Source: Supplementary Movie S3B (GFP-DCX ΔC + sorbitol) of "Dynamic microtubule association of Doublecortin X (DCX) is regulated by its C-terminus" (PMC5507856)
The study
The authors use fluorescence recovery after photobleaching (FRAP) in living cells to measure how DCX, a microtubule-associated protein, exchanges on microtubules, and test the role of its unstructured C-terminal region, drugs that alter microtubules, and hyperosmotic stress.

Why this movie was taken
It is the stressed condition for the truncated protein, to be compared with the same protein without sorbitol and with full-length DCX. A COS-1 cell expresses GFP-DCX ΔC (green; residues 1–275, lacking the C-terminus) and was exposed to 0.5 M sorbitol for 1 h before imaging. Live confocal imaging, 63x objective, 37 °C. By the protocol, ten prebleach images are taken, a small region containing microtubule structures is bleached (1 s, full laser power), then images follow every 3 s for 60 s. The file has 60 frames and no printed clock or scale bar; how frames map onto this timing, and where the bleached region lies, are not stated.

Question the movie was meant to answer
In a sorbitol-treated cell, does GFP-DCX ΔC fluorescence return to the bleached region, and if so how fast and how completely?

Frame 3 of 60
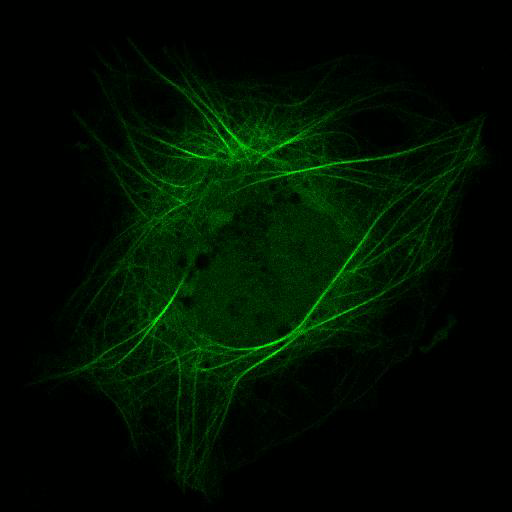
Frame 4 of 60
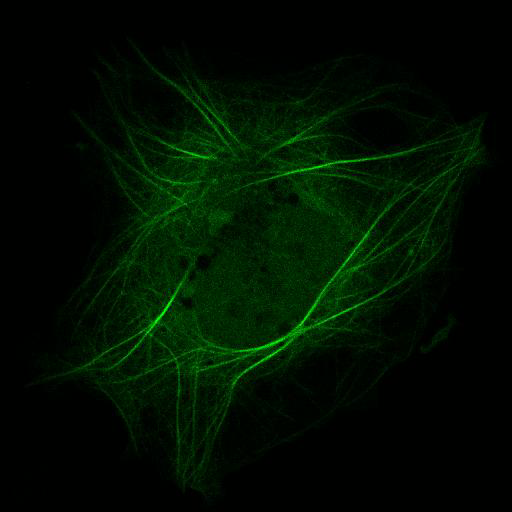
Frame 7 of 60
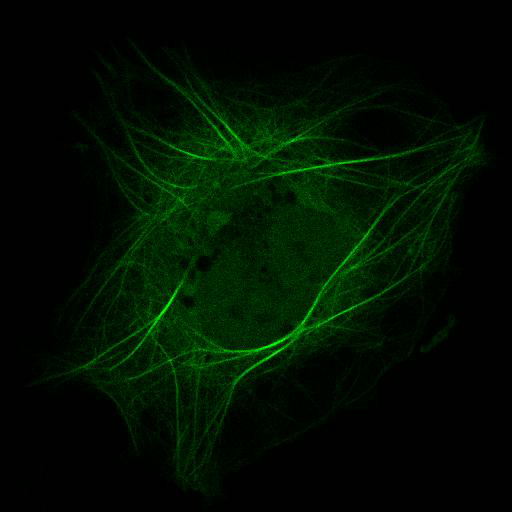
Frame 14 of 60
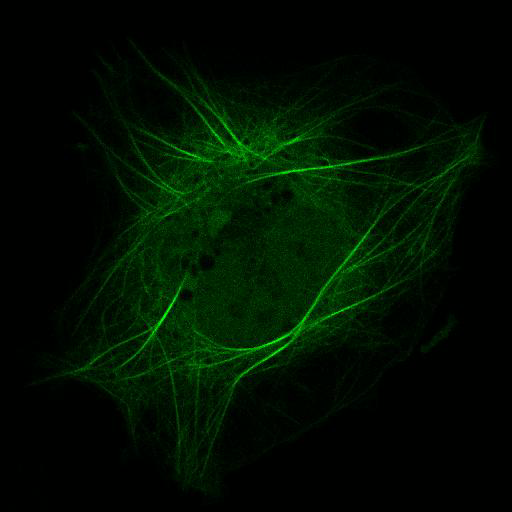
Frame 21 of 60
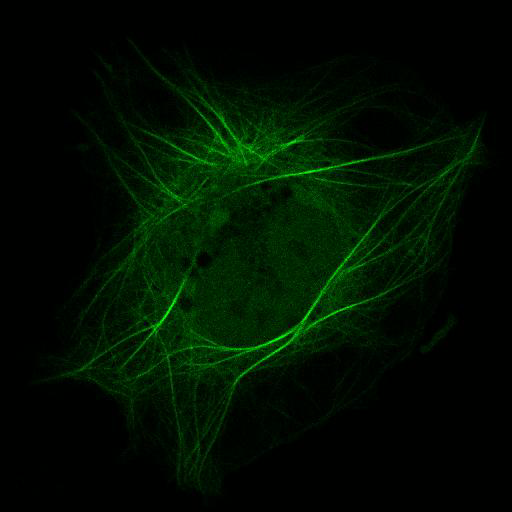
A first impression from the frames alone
Nearly complete, filament-patterned return of ΔC despite sorbitol, with no inward front. GFP-DCX ΔC drops at frame 4 where bundles meet and reappears along the same strands within a few frames. By my notes' measurements it is close to its prebleach level by about frames 17 to 21. The paired strands brighten along their bleached length together, without refilling from the outer end. This fits exchange through the cytoplasm on a surviving lattice. The notes record only about 70% recovery for full-length DCX in a companion sorbitol cell. If that holds, the tail may help retain DCX on microtubules under hyperosmotic stress. Each condition is represented by one cell, so this is a lead only.

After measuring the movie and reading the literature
Tail-less doublecortin recovers under sorbitol, as published
In one sorbitol-stressed cell, doublecortin lacking its tail returned to bleached microtubule bundles to about 90% of its starting level in under a minute; the source paper already plots this cell and the pooled comparison with the full-length protein.

Three tests the idea needs cannot be run on these files: tubulin recovery in the same bundles, more ΔC cells under sorbitol, and restoring or mutating the tail. The role of the tail is therefore untested here.

What is seen, in one of one cell: bleaching at frame 4 takes the core to 0.41 of its starting brightness, and it is back to 0.97 by frame 18. A box like the authors' plateaus at 0.91, between 0.80 and 1.04 when shifted. The same strands reappear early, but later the bundles move, and pixels that began bright return only to 0.80-0.85. 'Nearly complete' is true of the area, not shown for each bundle.

Comparison cells, one each, plateau at 0.87 for ΔC without sorbitol, 0.87 for full-length and 0.70 for full-length with sorbitol. The lower plateau for stressed full-length agrees with the paper; its published slowing does not appear in my single cell. Early ΔC values match Fig. 5D at about 3 s per frame, though my plateau is higher and the full-length sorbitol curve does not match.

Tubulin under sorbitol recovers slowly and only in part in two of two movies, so growth of new microtubules is an unlikely source. The second of these, listed as ΔC, shows the cell the authors' key labels full-length, so I draw nothing about ΔC from it.

Does the missing front prove exchange through the cytoplasm? No. I laid simulated bleaches on later frames of this cell to include its real bundle motion. Ring recovery fits exchange better; the widening of the deficit, from 35 to 59 pixels in three frames, was reached in 0 of 34 exchange windows and in 35% of diffusion windows. One paired strand filled evenly and the other inner end first. Exchange combined with a spreading soluble pool is the most likely reading, but is inferred.

The headline is published. Fig. 5 shows this cell and its curve, and Fig. 6 pools ten cells in each of three experiments: sorbitol slows full-length DCX and lowers its maximum but does not significantly change ΔC. The authors draw the same conclusion about the tail. Two cautions: ΔC is slower than full-length without stress, and its unstressed maximum differs between Figs 4 and 6. This is a confirmation, scored low.

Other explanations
1) Binding exchange alone, with no diffusion limit (the reader's use of 'no inward front'). About 0.2. Tested with simulated bleaches laid on 34 overlapping windows of the later frames, so real bundle motion is included. For: observed ring recovery at +2 (0.46/0.46/0.44) fits exchange (outer ring 0.44-0.54, 5-95%) better than diffusion (0.29-0.39). Against: the deficit widened, half-width 35, 39, 48, 59, 59, 62 px, then fell to 32 and 30; pure exchange reached 58 px at +3 in 0 of 34 windows, diffusion in 35%. The tests disagree, so neither pure model fits.

2) Exchange plus a spreading soluble bleached pool. About 0.6, inferred: near rings recover together while the 45-60 px ring stays at 0.86 from frame 4 to 7.

3) Tubulin turnover refills the zone. About 0.03: tubulin is slow in 2 of 2 sorbitol movies, but in other cells.

4) Bundles moving into the zone. About 0.1 as main cause; it does distort late values.

5) Cell or bundle differences explain the gap between proteins. About 0.1: possible for single cells; pooled data and blots argue against it.

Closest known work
PMC5507856 (opened): the source; same cell, curve, comparison and conclusion. Left over here: the spatial refilling test, which is inconclusive, and the file mismatch.

PMC9122500 (opened, passages): DCX self-associates on microtubules through its second domain and tail; it cites the source for tail removal slightly raising affinity. Same protein, in vitro; no sorbitol in the passages read.

PMC8352597 (not opened, abstract only): the tail of the related kinase DCLK1 controls microtubule binding through phosphorylation; different protein.

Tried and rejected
My first statement that ring recovery cannot tell exchange from diffusion was too strong: it holds for the inner 24 px, but the 24-36 px ring leans to exchange. My first use of MOESM19 as a ΔC control is withdrawn because its cell is labelled full-length in the key. Fixed bright/dim pixel classes as a bundle-only measure fail because bundles move. The strand kymograph is usable for about five frames and the left strand is noisy. A sharp-edged simulated bleach does give edge-first filling, so the ring test can detect a front. An extra folder of unconfirmed identity (other17) recovered to about 0.75-0.8 and is not counted.

